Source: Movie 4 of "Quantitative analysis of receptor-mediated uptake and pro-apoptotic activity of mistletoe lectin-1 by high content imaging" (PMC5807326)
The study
The authors use automated live confocal imaging and image analysis to study how ML1, a ribosome-inactivating protein from European mistletoe, interacts with cultured mouse tumour cells, and test its effects on cell survival.

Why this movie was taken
It is the untreated control of the apoptosis assay in the doxorubicin-resistant variant of the mouse breast cancer line 4T1; no ML1 was added. Nuclei are labelled with Hoechst 33342 (blue). CellEvent Caspase-3/7 Green reagent is in the medium: it is non-fluorescent until caspases cleave its quenching peptide, after which the dye binds DNA and fluoresces green. In ML1-treated wells of this assay the labelled toxin is the third colour (red). Single panel, 40x, 0–72 h; the methods give one image every 4 h. No clock or scale bar is visible in the two frames supplied.

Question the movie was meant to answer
Without toxin, what happens to the caspase reporter signal and to the nuclei of these cells over three days?

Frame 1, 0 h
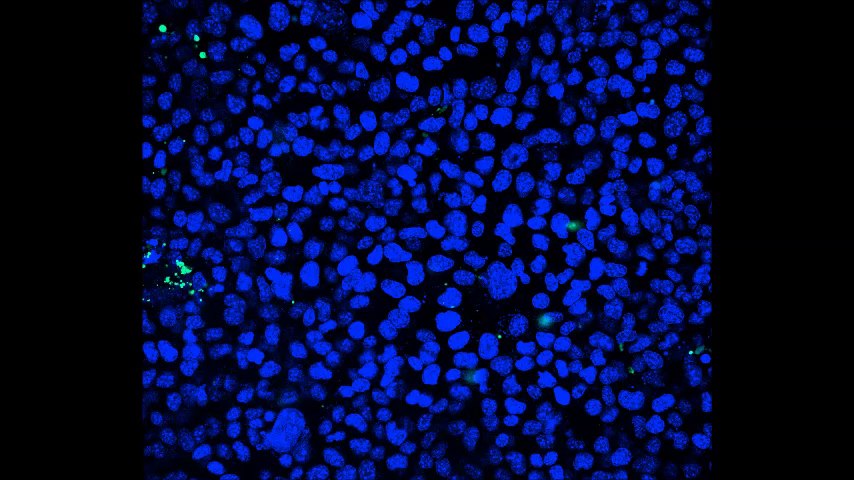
These are mouse breast carcinoma cells of the doxorubicin-resistant 4T1 line, growing as a crowded sheet with no toxin added, so the movie will show how much death arises from culture, dyes and imaging alone. In a healthy cell, caspases-3 and -7 wait as inactive zymogens. Death signals from mitochondria or surface receptors activate initiator caspases, which cleave them; the active enzymes then dismantle the cell and also release the CellEvent dye to bind DNA. In treated wells, ML1 would be expected to reach this pathway by inactivating ribosomes.

At the start nearly all cells are caspase-silent: hundreds of smooth, oval Hoechst-labelled nuclei lie close together, many with the speckled chromatin typical of mouse heterochromatin. Nuclear size varies widely, and a few giant nuclei are probably polyploid, although overlapping nuclei could mimic some. Hoechst intensity also differs between cells, through DNA content, focal depth or perhaps dye efflux, since drug-resistant cells often overexpress pumps that export Hoechst.

CellEvent marks only scattered sites. A cluster of small, bright bodies at one edge of the field looks like the fragments of cells already dead, while a few hazier signals may be dying cells out of focus. This is low background apoptosis, present before the time course begins.

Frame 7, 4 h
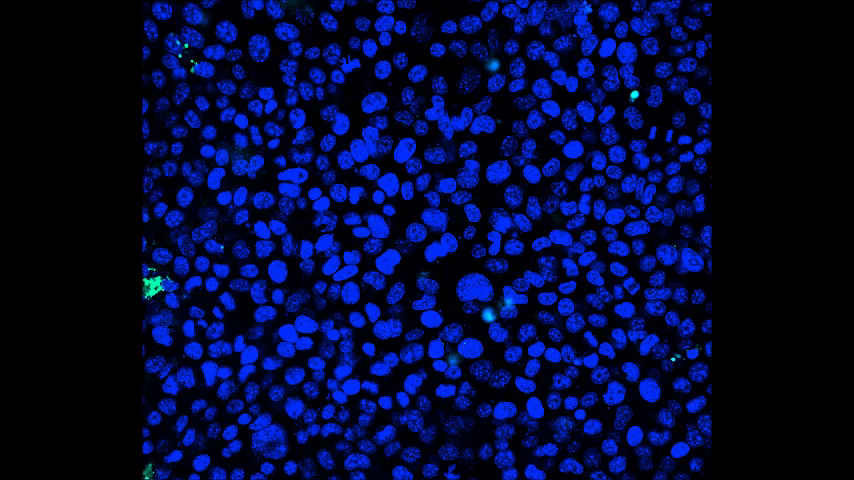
The untreated sheet is still proliferating, and apoptosis remains rare. In the upper part of the field, one cell has condensed its chromatin into a ragged plate with projecting arms, probably prometaphase or an unaligned metaphase. Near the opposite side, two short parallel bars of chromatin are probably sister sets separating in anaphase or telophase. Hoechst loading and imaging have therefore not blocked division so far. Mitosis usually lasts about an hour, so 4 h sampling misses most divisions.

Caspase activity has not spread. Allowing for a small field shift, the CellEvent-positive cluster at the edge is probably the same group of dead-cell remains, now more compact. A compact bright body and a few hazy ones appear at new sites, while some earlier signals are gone. These may be newly dying cells, or loose corpses drifting through the focal plane. Most nuclei remain intact, including a giant one, now notched and smoother, that seems to persist from 0 h.

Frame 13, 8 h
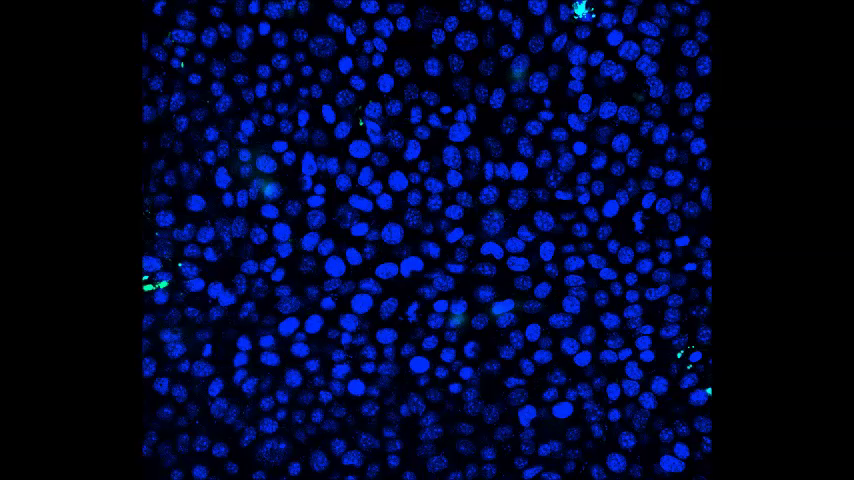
The untreated cells are still entering mitosis. Two fresh chromosome figures, one in the central sheet and one toward its side, form ragged, condensed plates consistent with prometaphase or metaphase. The one in the central sheet has small outlying pieces that may be unaligned chromosomes. The earlier mitotic figures are gone, as expected if those divisions finished, though daughters cannot be traced because neighbouring nuclei have rearranged so much, through migration, crowding or a shift in focus. The conspicuous giant nucleus can no longer be identified either, so its fate is unknown.

Apoptosis remains sporadic. At the upper edge, CellEvent now lights a burst of fragments where ragged, condensed chromatin with only faint CellEvent lay at 4 h. If this is the same cell, caspases were just switching on at 4 h, and within one interval they became fully active and the nucleus broke up, but drifting debris could look similar. Elsewhere the large edge cluster has shrunk to a few bodies, probably through dispersal, loss of focus or engulfment by neighbours, so death is not accumulating.

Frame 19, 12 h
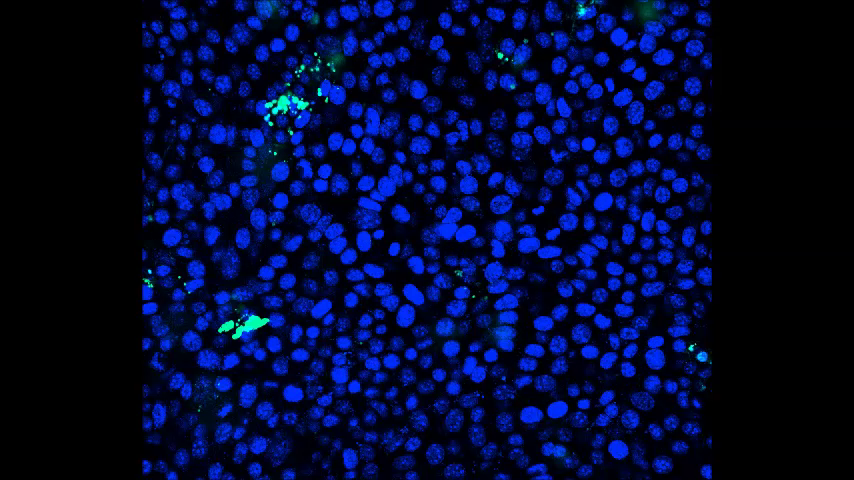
Apoptotic material has increased in the untreated sheet, but only in patches. Two large CellEvent-positive groups now lie where intact, caspase-silent nuclei filled the sheet at 8 h. The upper one is a spray of round bodies with Hoechst-positive fragments, as expected when caspases break up nuclei and cells bleb apart. It spans several nuclear widths, so it may hold more than one cell or one polyploid cell. The lower is a denser clump, perhaps packed corpses. Either could also be floating debris that settled into focus. I therefore qualify my 8 h remark that death is not accumulating: the signal varies patchily. The upper-edge burst has meanwhile faded to a remnant.

Around these patches, nuclei stay smooth and caspase-silent, giving no sign that death is spreading. Division probably continues: right of centre, two parallel chromatin bars suggest anaphase or telophase, and the 8 h mitotic figures are gone. Two large adjacent nuclei low in the sheet have probably stayed in place, so the rearrangement elsewhere is partly real cell movement.

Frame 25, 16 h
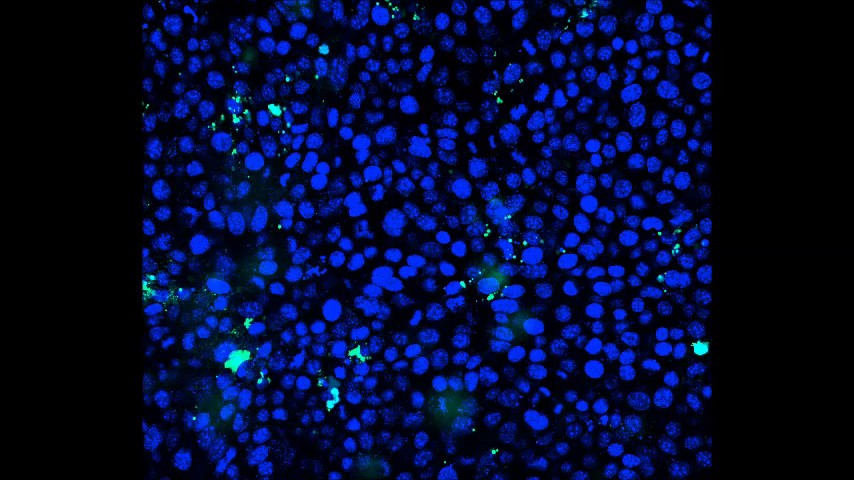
Apoptosis now touches more sites in the untreated sheet, still as scattered single cells or small groups. At the right-hand margin, a rounded, Hoechst-bright body with weak CellEvent at 12 h is replaced nearby by a compact, intensely labelled one, probably the same cell completing caspase activation. The upper spray has broken into smaller bodies beside one dense clump. A compact lower clump lies about two nuclear widths from the 12 h one, so those remains either shifted or were replaced. New labelled clumps lie nearby, and small fragments dot the centre and right. Some could be dispersed older debris, so counting sites would overstate new deaths.

Most nuclei remain intact and caspase-silent, and division probably continues at several sites: two separated chromatin bars just above centre suggest anaphase or telophase, while short dense bars near the upper edge and below centre-left may be metaphase plates. A ragged scatter of chromatin left of centre lacks CellEvent; it could be a disordered prometaphase or a nucleus breaking up before, or without, detectable caspase activity. Crowding may contribute to this background death, but these frames cannot identify its cause.

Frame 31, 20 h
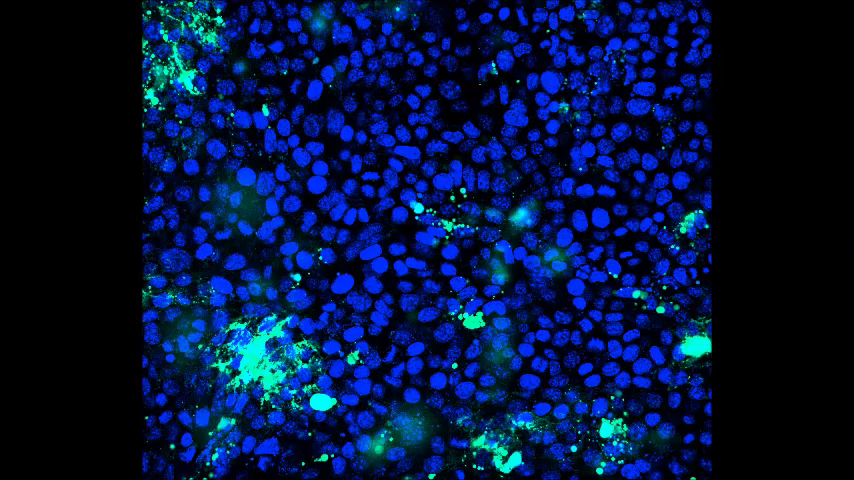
Caspase-positive material has expanded sharply in the untreated sheet, from about 1% to 7% of the field in one interval. Around the dense clump at lower left, CellEvent now marks a ragged, branching patch many nuclei wide. Similar masses lie in the upper-left corner and along the lower edge, and the compact body at the right margin has enlarged. Apoptotic cells may be dying in local groups, but intact, caspase-silent nuclei still show within the patches. Some of the spread is therefore probably sticky debris and released DNA binding the activated dye, on or between living cells, so labelled area overstates new deaths.

The ragged chromatin left of centre has gone, and a small CellEvent-positive body lies nearby; this weakly favours a dying cell over prometaphase, though the link is uncertain. Elsewhere the cells are still multiplying: jagged bars above centre-left, below centre and near the right margin look like metaphase plates, and roughly 15% more nuclei are visible than at 0 h. Right of centre, one caspase-silent nucleus seems split into several pieces, perhaps a micronucleated cell after a faulty division. Division and patchy death thus continue side by side; crowding, nutrient depletion or dye and light stress could contribute.

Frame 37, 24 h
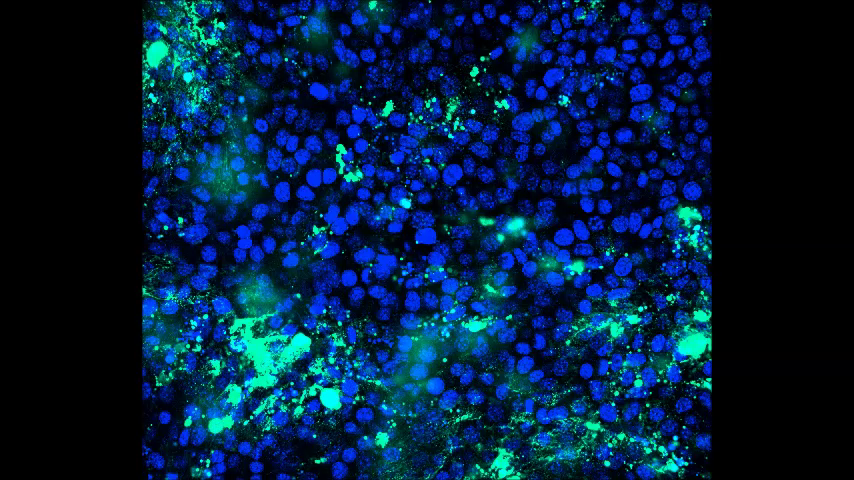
Caspase-positive material now runs through much of the lower half of the untreated sheet, so the 12 h view that death was staying in patches no longer holds. The dense lower-left mass is surrounded by CellEvent-labelled bodies and small Hoechst-positive fragments, the expected products of nuclear breakup, and the upper-left and right-margin groups have also grown. New clumps in the formerly quiet upper centre suggest that further cells have died there, or that corpses have settled there.

Much of the new signal along the lower edge is fine grains and streaks rather than whole nuclei. Without professional phagocytes, apoptotic cells in culture often go on to lyse, so this is probably leaked, dye-stained DNA and debris coating survivors. Many intact, caspase-silent nuclei remain among it, and the upper-right sheet is largely spared. The 20 h metaphase-like plates are gone, compatible with completed division; convincing mitotic figures are now hard to find, but one time point cannot show that proliferation has slowed.

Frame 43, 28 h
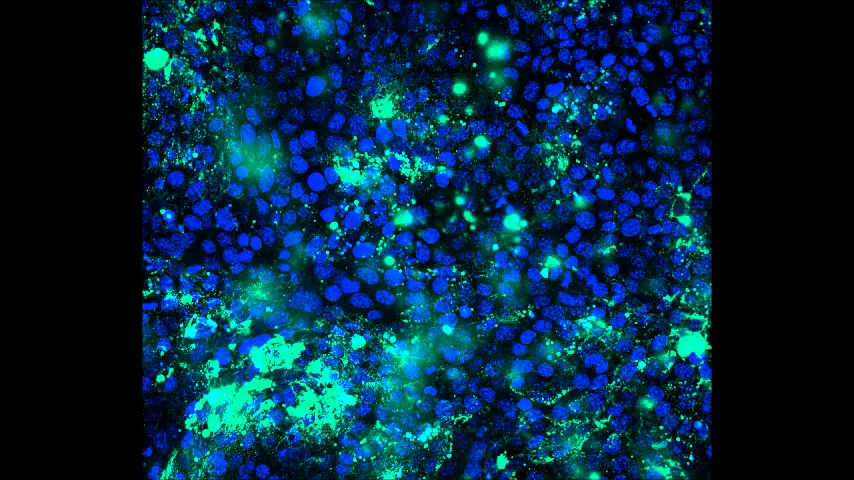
Dead cells in the untreated sheet now seem to be coming apart, so caspase-positive material spreads faster than whole cells can be seen dying. At lower left, two compact bodies carrying both CellEvent and Hoechst have given way to broad, lacy patches at about the same sites, and the older mass beside them has become a ragged rosette. This fits corpses losing membrane integrity and spilling dye-bound chromatin over their neighbours, although fresh deaths there could add to it. Several intact, caspase-silent nuclei still show through the gaps.

Death has probably also reached the upper centre, where small clumps have grown into bursts and new round, partly blurred bodies appear, perhaps dying cells lifting above the sheet or drifting debris. The upper-right sheet is no longer so spared, with new fragments among its nuclei. Fine upper-left signal has thinned, so debris also disperses. A few short, dense chromatin bars toward the upper right may be metaphase plates, suggesting that proliferation has not stopped.

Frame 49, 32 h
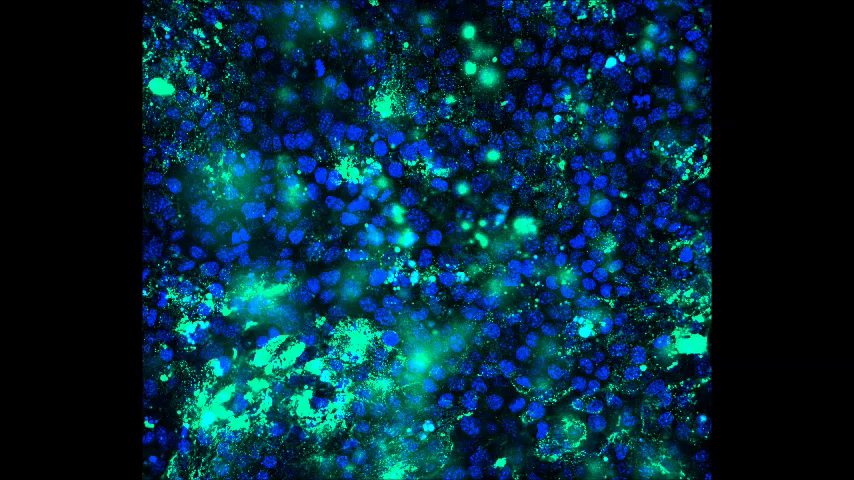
Caspase-positive material is near its limit in the untreated sheet: it covers about a third of the field, only slightly more than at 28 h, and the lower-left masses have stopped growing. Corpses still appear to break open there. A compact CellEvent-positive body at their upper edge, ringed by fine grains at 28 h, is replaced at the same site by a broad, granular rosette, as expected if an apoptotic cell lost membrane integrity and spilled dye-bound chromatin. Neighbouring patches have opened up, with caspase-silent nuclei visible in some gaps. Toward the lower right, fine grains trace ring-like outlines, probably debris caught along the borders of surviving cells.

Cells also continue to die. Just below centre, a new cluster of round bodies carries both Hoechst and CellEvent, consistent with recent nuclear breakup, though settled debris could look similar. Anchored clumps keep their positions while blurred round bodies in the upper centre rearrange, so those are probably loose.

Proliferation persists: a ragged plate at upper left resembles metaphase, and a lobed chromatin figure at upper right is probably also mitotic.

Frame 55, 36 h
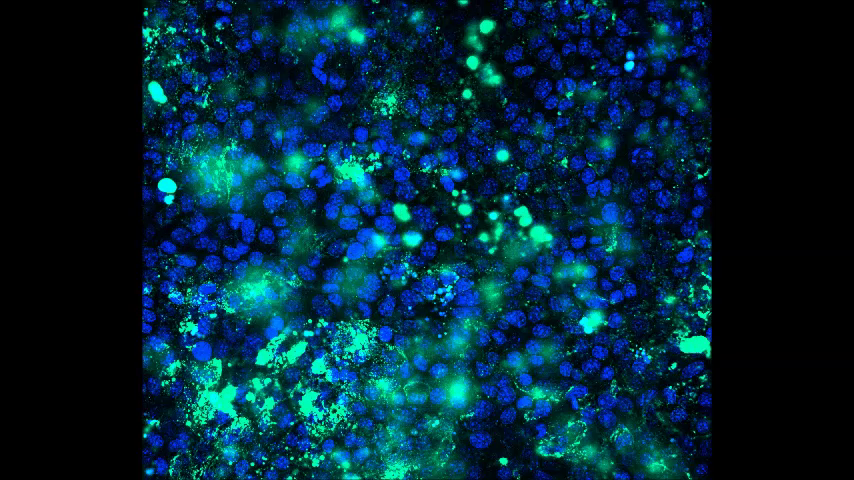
Caspase-positive material has begun to recede from the untreated sheet: its area falls by about a tenth, so labelled debris is now lost faster than dying cells add it. The lower-left rosettes have thinned, with wider gaps between them, and granular debris along the right margin has mostly gone. Dispersal, uptake by neighbours or nuclease digestion could each explain this, as could loss of focus.

Cells probably still die. Near the left margin, a compact pair of bodies carrying both Hoechst and CellEvent now lies where none was visible at 32 h, though a corpse could have drifted in. Just below centre, the earlier fragments have dimmed, and beside them lies a fresh scatter of Hoechst-rich bodies with weak CellEvent: either another nucleus breaking up or the same debris displaced. Compact bodies above it are larger or better focused.

At upper left, the metaphase-like plate is replaced by two small, touching chromatin masses, probably daughter nuclei. The lobed mitotic figure has also gone, so division probably continues.

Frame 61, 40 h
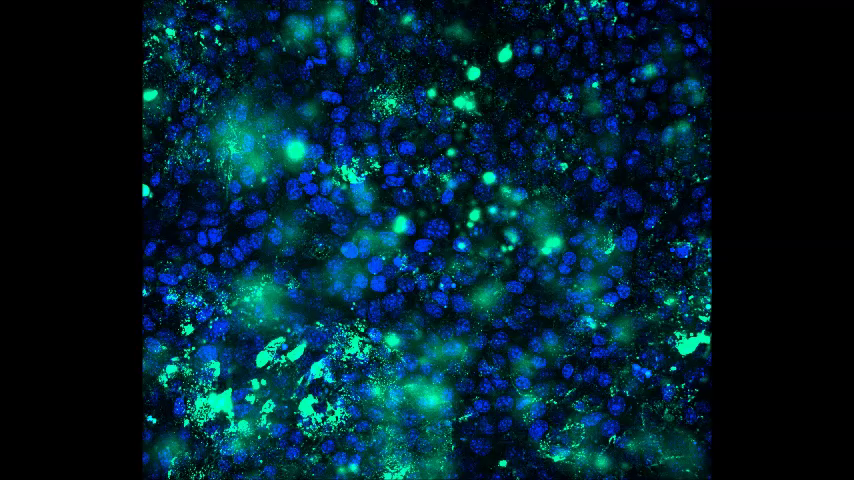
Dead-cell material continues to recede from the untreated sheet, by about an eighth in area and more in its dense parts. The CellEvent-positive clump left of centre has lost much of its dense core and become a lacy patch, and the lower-left masses have lost about a fifth of their bright area while staying anchored. Just below centre, the Hoechst-rich fragments have mostly gone, so that debris is dispersing, being taken up by neighbours or leaving focus. The compact body near the left margin has moved to the edge of the field, which weakens my 36 h suggestion of a local death there. A bright round body at mid-left now sits where a blurred one lay, either a dying cell gaining signal or a corpse settling into focus.

Most nuclei remain intact and caspase-silent. A lobed, dense chromatin figure beside the lacy clump is replaced nearby by two small, closely paired nuclei, probably daughters. The upper-left pair I called daughters is less secure: irregular, dense chromatin still lies there.

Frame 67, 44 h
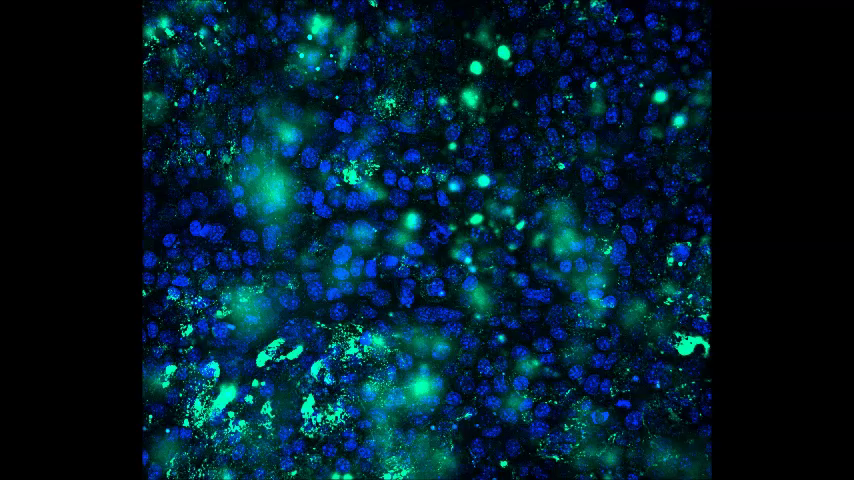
The untreated sheet is still clearing labelled remains, while loose corpses are reshuffled above it. The bright CellEvent-positive body at mid-left has gone, and a broad, blurred signal now lies below it, so the 40 h alternative of a dying cell gaining signal looks weaker than a floating corpse changing depth. Conversely, hazy signals at upper left and upper right are replaced by compact round bodies, either corpses settling into focus or cells completing apoptosis. The lower-left masses have lost about another fifth of their bright area, a steady erosion in place.

The lacy clump left of centre stays anchored while nuclei around it shift, so living cells are probably migrating past fixed debris. The small nuclear pair nearby seems to persist, supporting its reading as daughters. Proliferation probably continues: near the centre, ragged, condensed chromatin replaces a large speckled nucleus, perhaps prometaphase, and a short dense bar at lower right resembles a metaphase plate. Most nuclei remain intact and caspase-silent.

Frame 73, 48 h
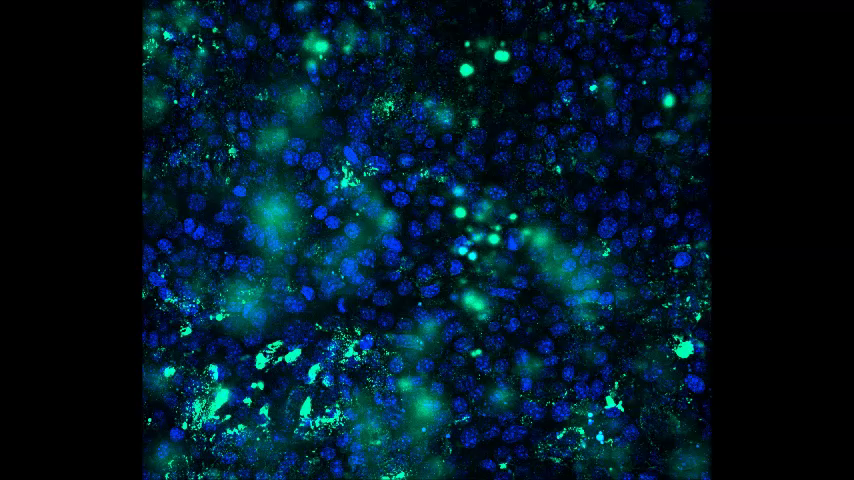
Most of the untreated sheet remains alive and caspase-silent, while death continues in isolated spots. At lower right, a branched CellEvent-positive clump now lies almost where the short chromatin bar was at 44 h, with small bodies carrying both Hoechst and CellEvent just below. A cell has probably broken up there, although a corpse could have landed. My metaphase reading of that bar is therefore less secure: it may have been condensing apoptotic chromatin, or a cell that died in or soon after mitosis.

Older remains are still eroding. The lacy clump left of centre has lost more of its core but stays anchored, and the lower-left masses have lost about a third of their bright area. The round bodies near the centre have regrouped, as loose corpses would.

The paired nuclei beside the lacy clump persist, slightly farther apart, consistent with daughters separating. The central prometaphase-like figure has given way to smooth nuclei, so that division may have finished. Proliferation has not stopped: left of and below centre, a short, dense, caspase-silent chromatin bar is probably a metaphase plate.

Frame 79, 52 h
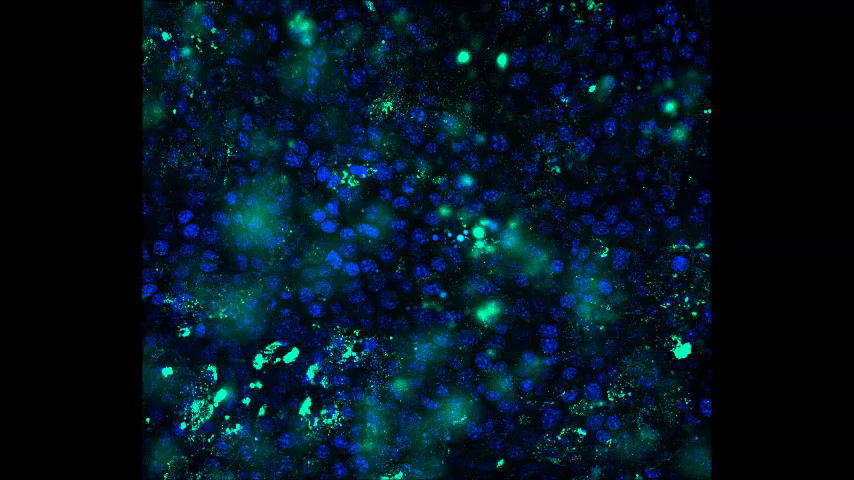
Most untreated cells remain alive and caspase-silent, while loose remains disperse faster than anchored ones. The branched CellEvent-positive clump at lower right and the Hoechst-positive bodies below it are largely gone, so they were short-lived or loose; my 48 h suggestion that a cell broke up there is now weaker. By contrast, the lower-left masses keep their positions while thinning, and the lacy clump left of centre is reduced to small pieces.

Near the centre, a row of Hoechst-rich bodies with varying CellEvent now lies beside a larger, strongly labelled one. This could be another nucleus fragmenting, but bodies of both kinds were already there, so rearranged corpses are at least as likely.

The paired nuclei beside the eroding clump persist. The metaphase-like plate left of and below centre is gone, compatible with completed division, but no clear mitosis replaces it. Hoechst has been fading for many hours, and the typical nucleus is now about 40% as bright as at 0 h. Its chromatin speckles are still distinct, so dye loss, dilution by division or bleaching explains this better than changed depth.

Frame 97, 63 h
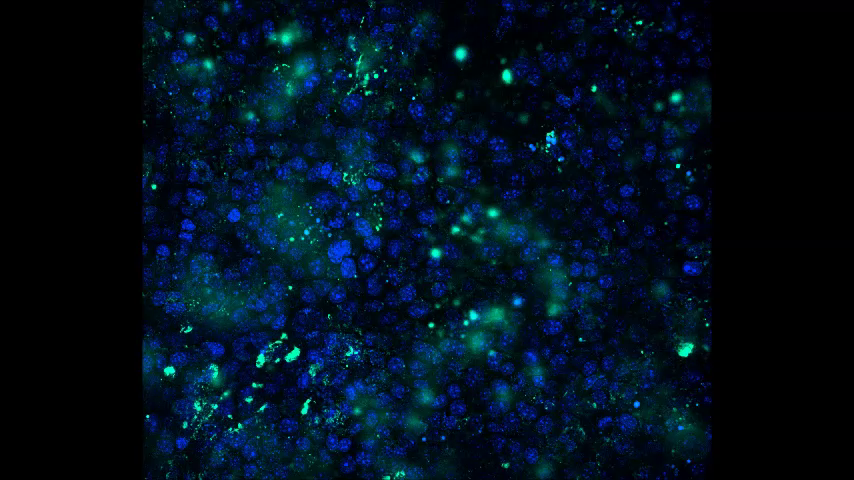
Small groups of apoptotic bodies still appear in the untreated sheet, while older remains clear away and labelled area falls by about half. Right of and above centre, a tight cluster of fragments carrying Hoechst and CellEvent has appeared late in the interval. A compact, Hoechst-bright body arose about one nuclear width away earlier and still seems to lie there, now smaller, so it is probably not the nucleus that produced the cluster; another cell may have broken up, or corpses settled. Bursts of CellEvent-positive bodies also appeared at the upper edge early on, then vanished, and left of the upper centre late in the interval. Such brief signals suggest loose corpses as much as local deaths. Small mixed bodies left of centre, within an older haze, are equally uncertain.

The row near the centre became several strongly labelled bodies, then dwindled to a few, favouring rearranging corpses. Granular debris at lower right has mostly faded, whereas the lower-left masses have thinned in place.

Most nuclei remain intact and caspase-silent. One left of centre has enlarged and now looks lobed, from growth, polyploidy or overlap. The presumed daughter pair can no longer be followed, and I see no convincing mitosis.

